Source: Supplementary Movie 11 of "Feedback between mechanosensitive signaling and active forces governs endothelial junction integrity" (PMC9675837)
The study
The authors combine a chemo-mechanical computer model with live imaging of cultured human umbilical vein endothelial cells (HUVECs) to study how cell-cell junctions in an endothelial layer are maintained and remodelled, and how contractility, cadherin bonds and actin polymerization contribute.

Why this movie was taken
It follows one multi-cell vertex (a place where several cells meet) over hours. The cells express GFP-tagged VE-cadherin (green), an adhesion protein of endothelial cell-cell junctions; cell bodies are not separately labelled. No drug treatment is stated. Single panel. The printed clock runs from 0 to 220 min, with 22 min between images. Scale bar 20 µm. The paper's vertex experiments used HUVEC monolayers on a collagen layer about 60 µm thick, imaged by confocal microscopy and shown as maximum-intensity projections; it is likely but not stated that this movie was made the same way, as the time step given there is 10 min.

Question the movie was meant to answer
How do the junctions at a single multi-cell vertex behave over several hours, and does the contact between the cells there change?

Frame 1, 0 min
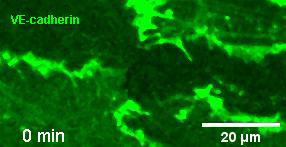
These are human endothelial cells from a monolayer, the sheet that lines vessels, filmed where several of them meet. VE-cadherin molecules on neighbouring cells bind one another across the junction and connect through catenins to actin. In endothelium generally, actomyosin contraction loads these bonds, while actin polymerization pushes membrane forward and can bring separated edges back into contact. Vertices are weak points: in other HUVEC monolayers gaps open there more often than along two-cell borders, even without a drug (PMC6497229). The movie asks whether the contact here holds, opens or re-forms over hours.

At the start, the vertex is not sealed by continuous VE-cadherin. Five junction arms, rich in VE-cadherin, approach from different sides but stop short of each other, around a dim area roughly 15 µm across. The dim area has the same diffuse signal as the strip running on between the two right-hand junctions, so it is probably the blunt end of one cell that expresses little GFP-VE-cadherin, with a poorly marked border, rather than an intercellular gap. The arms are jagged and uneven: the upper one carries finger-like extensions and a thin spike pointing onto the dim cell, and a separate VE-cadherin patch lies near the lower arms. Such shapes suggest junctions under pulling force or remodelling, perhaps with retraction fibres, but one frame cannot show direction.

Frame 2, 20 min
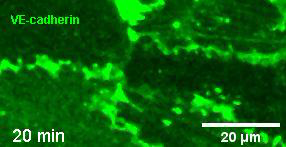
The cells have remodelled every junction arm within about 20 minutes, and contact on the left side of the vertex looks more continuous. The upper arm has lost its fingers and spike, leaving a dense VE-cadherin wedge and a separate patch. From that patch a faint line now runs down to the left arm, whose end nearly meets the lower-left arm. This is probably a thin, newly forming contact, made as actin-driven protrusions bring membranes together before many cadherins cluster, although a bare cell edge could look similar.

Elsewhere adhesion is less even: the left arm has broken into clumps, the upper-right junction has thinned, and the lower-right one has split into patches with nearby puncta. Local bond rupture under tension or VE-cadherin internalization could each cause this.

The faint line also gives the dim area a left border, which supports reading it as a low-expressing cell that is beginning to mark its contact with its neighbours.

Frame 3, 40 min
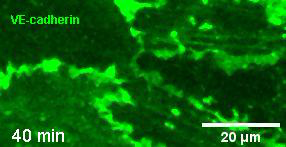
The dimmest cell now has VE-cadherin along most of its border, which strengthens the view that the dark area is a low-expressing cell rather than a large hole. The faint line from the upper patch has brightened and curves around this cell's blunt tip, then continues through new, diffuse patches toward the lower-right junction. Cadherin is probably accumulating where membranes have recently met, replacing the clumps and puncta seen there before.

The tip's border has also shifted about 3 µm away from the left arm, either because the cell retracted or because its neighbours advanced. The left and lower-left arms still end short of it, so the vertex core remains poor in VE-cadherin: a small gap or weak contact.

Along the upper-right junction, VE-cadherin has spread into a broad plaque. In other endothelial work, such plaques form where actin-driven lamellipodia overlap a neighbour; that is plausible here, but actin is not labelled.

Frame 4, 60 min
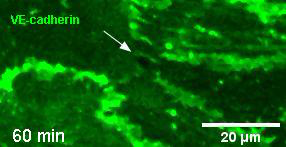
The cells strengthen contacts around the vertex while adhesion at its core fails. The VE-cadherin line that curved around the dim cell's tip at 40 min has faded, leaving thin strands beside a spot 2–3 µm across, marked by the authors' arrow. The spot has less than half the signal of the dim cell's body, so it is probably a small intercellular gap, although VE-cadherin alone cannot prove bare substrate. It lies where that cell's tip had been, so the dim cell has probably drawn back from its neighbours there. Bonds may have ruptured under pull from several cells, or cadherin may have been internalized first.

Meanwhile, the left cell's two junction arms have almost joined into one border around its end, which now lies about 4 µm farther from the core. Its neighbours above and below probably meet in the space between, where VE-cadherin is still sparse; this would be a partial neighbour rearrangement. Both right-hand junctions have become more continuous, diffuse bands, consistent with overlapping membranes, so the weakness is local to the vertex.

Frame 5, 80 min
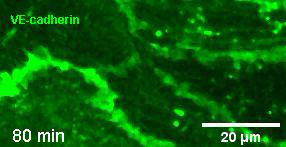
The cells have probably closed the small gap at the vertex and are building a new contact there. The dark spot is no longer distinct, and a faint VE-cadherin line, about 9 µm long, now runs from the left cell's border to the old gap site, then bends up to the upper arm. This supports the neighbour rearrangement suggested earlier: the cells above and below now appear to share a border where VE-cadherin had been sparse. Actin-driven protrusions probably brought their membranes together, letting cadherins bind and accumulate. The line is still weak, so the contact may be young, and the earlier one faded.

The left cell's two arms have fused into one continuous border. Part of its upper side has thinned and straightened beside a thick, spiky plaque, consistent with tension and cadherin redistribution. The upper arm is also smoother and more continuous, whereas the inner end of the upper-right junction remains patchy, so sealing around the vertex is uneven.

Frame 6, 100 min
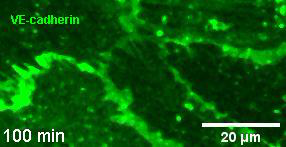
The lower cell has probably advanced into the vertex, moving and extending the young contact. Its faint VE-cadherin border with the upper-left cell now takes a more direct route from the left cell's border to the upper arm, about 5 µm further up. Faint strands fan out below the upper arm, as expected if a lamellipodium slides over or under a neighbour, though actin is unlabelled.

The two right-hand junctions now connect at the dim cell's tip, and a weak VE-cadherin line links that point to the upper arm. The single vertex may therefore be resolving into three-cell corners separated by short contacts. No distinct dark gap has returned, but VE-cadherin here is still sparse, so adhesion is probably immature.

The left cell's border has moved about 3 µm back toward the vertex, partly reversing its earlier retreat, while its far-side plaque has split into slanted spikes, consistent with a junction under pull. The upper arm has thickened as the lower-right junction has narrowed, so remodelling continues.

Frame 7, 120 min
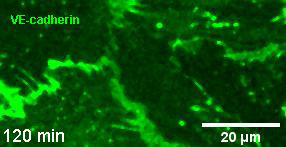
The vertex's young contacts are failing on its right side, while the left cell pushes back in from the other. The weak VE-cadherin link between the upper arm and the right-hand junctions has gone, and so has the fan of strands below the upper arm. The upper arm's dense part has pulled back, leaving one thin, faint line down to the left cell. The proposed resolution into stable three-cell corners was therefore premature.

The left cell's blunt end has advanced about 3–4 µm toward the vertex, and its border with the lower cell is now a smoother, continuous band. By contrast, the lower-right junction has thinned to a short strand and puncta, and the upper-right one is interrupted. Bond rupture under pull or VE-cadherin internalization could explain this loss. The core is dim but not clearly darker than the cells around it, so adhesion has weakened without proof of an open gap.

On the left cell's far side, the plaque has become a zigzag with thin spikes up to 6 µm long, probably retraction fibres or a junction under oblique tension.

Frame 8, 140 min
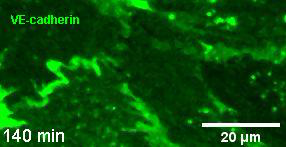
The left cell has lost the continuous VE-cadherin border around its blunt end, so adhesion loss has now spread to the side of the vertex that seemed most secure. The border is interrupted for roughly 7 µm: its upper part ends in a hooked piece with faint strands beyond it, while the lower part now starts as a tapered tip about 3 µm further toward the dim cell. Bonds probably ruptured as neighbours pulled these pieces apart, though cadherin internalization remains possible.

The dim cell's border has moved about 4–5 µm away from the vertex, and the vacated area has a diffuse signal like the lower cell's. The lower cell has therefore probably spread there, rather than a hole opening. The upper-right junction has become a broad, diffuse band, consistent with overlapping membranes.

On the left cell's far side, the long spikes have shortened and the zigzag has joined the upper border, but its link to the outer plaque has faded. Adhesion is being redistributed, without stable sealing at the core.

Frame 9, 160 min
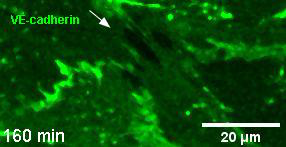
The cells have lost contact at the vertex, and several gaps have probably opened between them. Three slits, darker even than the dim cell's body, now lie between the upper arm and the lower-left junction, near the authors' arrow. The longest is about 12–13 µm by 3 µm, and together they cover about 50 µm², more than ten times the gap at 60 min. The longest opened close to where the young contact had formed and faded, while the lowest lies beside the break seen in the left cell's border at 140 min. The openings therefore follow sites that had already lost cadherin, where bonds were probably too few to resist contraction of the surrounding cells.

Thin VE-cadherin strands remain between the slits, running parallel to them. They are probably membrane tethers or retraction fibres, which could help the edges rejoin.

The lower-left junction has frayed into short crosswise patches, suggesting uneven pull, while a beaded VE-cadherin line has returned along the dim cell's border. On the left cell's far side, the outer plaque has disappeared from view, by disassembly or movement out of the field, and the zigzag persists.

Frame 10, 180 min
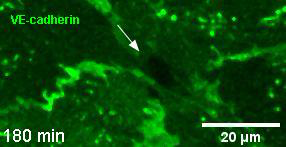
The cells have probably gathered the openings at the vertex into one while re-forming contact beside it. Of the three slits, only one large gap, now rounder at about 9 by 5 µm, and one small gap below it remain, and the total open area has fallen from about 50 to 40 µm². Both lie roughly 6–7 µm toward the dim cell from the earlier openings, and that cell's tip has retreated about 5 µm away from the vertex over the same time. The left cell's zigzag moved by only about 1 µm, so the gaps have been carried or re-formed toward the dim cell rather than the whole sheet shifting. Rounding suggests the edges are drawn apart by contraction, though slits that merged could look similar.

Between the two gaps runs a VE-cadherin line that reaches from the left cell's border to the large gap's edge, where tether-like strands lay before. The strands may have helped the edges rejoin: the interruption seen at 140 min has been bridged along the upper side.

The dim cell's beaded border has given way to a diffuse patch, while the upper-right junction has narrowed into a sharper line. The upper arm fades out before reaching the gap, so sealing remains incomplete.

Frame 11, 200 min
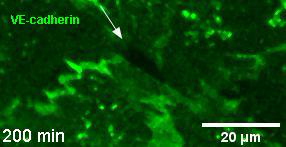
The cells still hold the vertex open, but the opening has probably changed from a rounded hole into a slit as its lower-left side is pulled taut or pushed forward. The gap is now about 13 µm by 4 µm, hardly changed in area, and reaches back toward the upper arm, while the small gap below it has closed. A faint, even signal now fills that site and ends at a nearly straight edge along the slit, so the left cell, or the lower cell beneath it, has probably spread there as a thin sheet.

The VE-cadherin line that had bridged toward the gap has faded, so that contact did not last. A new faint line has instead appeared above the slit, rising about 7 µm from the side facing the dim cell. It may be a young border forming between cells on that side, or a folded free edge.

Older junctions are weaker around the vertex. The upper arm has mostly disappeared from view, the upper-right junction has broken up and its inner end lies about 4–5 µm further away, and the zigzag has become more angular and separated from its outer patches. Bond rupture under uneven pull or cadherin internalization could explain this.

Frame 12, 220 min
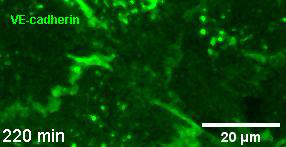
The cells have probably closed the slit at the vertex, mainly by moving and spreading into it. No darker opening remains there, and the site has a faint, even signal like the neighbouring cell bodies. The upper arm's dense VE-cadherin segment has returned to view and reaches about 8 µm toward the vertex, with puncta beside it, so the upper cells have probably advanced. The arm's earlier disappearance was therefore at least partly movement, not only adhesion loss.

New borders are taking shape around the closed site. The lower-left junction's diffuse upper part has given way to a thin, nearly straight VE-cadherin line about 15 µm long, consistent with a contact consolidating under tension. The faint line that stood above the slit at 200 min now runs about 10 µm past its far side, down toward the end of that straight line. It is probably a young contact, but it is weak and does not join the upper arm or the left cell's border.

Farther off, most of the dim cell's former area now matches its neighbours' diffuse signal, perhaps because a neighbour has spread over it. One patch there, about 5 µm across and 30 µm from the vertex, is as dark as the earlier openings. It may be a new gap, though compression is coarse here and this is one frame.

Across the 220 minutes, contact at the vertex was repeatedly lost and regained, so this closure may again be temporary.

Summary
Endothelial cells hold each other through VE-cadherin bonds linked to actin. In endothelium generally, actomyosin pull loads these bonds and actin-driven protrusions bring separated membranes back together. Actin and force are not visible here, so their roles are inferred.

The cells never built a continuous, cadherin-rich seal at this vertex. At 0 min five junction arms stopped short of each other around the blunt end of what is probably a low-expressing cell. By 40 min VE-cadherin outlined that cell's tip, but the outline faded and a small probable gap appeared at the tip's former site at 60 min. It closed by 80 min, and young contacts extended until 100 min. Adhesion then weakened: links on the right were lost at 120 min, and the left cell's border broke at 140 min. Several slits, about 50 µm² together, opened at 160 min, gave way to a rounder gap and a small one at 180 min (about 40 µm²), and became one long slit of similar area at 200 min. At 220 min neighbouring cells had probably spread over the site, with only a faint cadherin line beside it.

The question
The contact does change: the junctions remodel at every time point, and contact at the vertex is lost and regained at least twice within 220 min. A small gap at 60 min is gone by 80 min. Larger gaps at 160 min persist, changing shape and place, through 200 min and are no longer seen at 220 min. Gaps that open and close at vertices without a drug are known from other HUVEC monolayers (PMC6497229).

The movie answers the question partly. The openings at 60 and 160–200 min are convincing because each is clearly darker than the dimmest cell body; the first is only about 3 µm², so its outline is uncertain. Without a membrane or substrate label, true gaps and closure remain inferred, and 20 min steps by the printed clock (22 min in the movie's description) hide how they form. The whole field also dims by about a third, so slow loss of junction signal is partly bleaching. One vertex cannot establish a mechanism.

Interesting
Thin VE-cadherin strands lie between and parallel to the slits at 160 min, and by 180 min a line bridges toward the gap where they lay. They may be membrane tethers that guide re-contact. I am moderately confident they are tethers, less so that they guide closure, since they cannot be followed singly and the line faded by 200 min; a membrane label, faster imaging and laser cutting of single strands would test this.

A patch as dark as the earlier gaps appears at 220 min, about 30 µm from the vertex, where the dim cell had been. Pull released by closing one gap could open another nearby. My confidence is low, because it is seen once in a coarsely compressed area; later frames and a substrate label would settle it. Puncta are less telling: they increase by about 80–120 min and then level off, and in other HUVECs VE-cadherin-GFP also fills vesicles around the nucleus (PMC4320108), so they need not be cadherin internalized from broken junctions.

At 140 and 220 min, sites that had lost their border or held a gap carry a faint, even signal like nearby cell bodies. Cells may cover such a site by spreading before they build cadherin adhesion there; after thrombin, lamellipodia fill gaps between HUVECs (PMC4320108). I am moderately confident; membrane and actin labels, with Arp2/3 inhibition after a gap opens, would show whether spreading comes first.

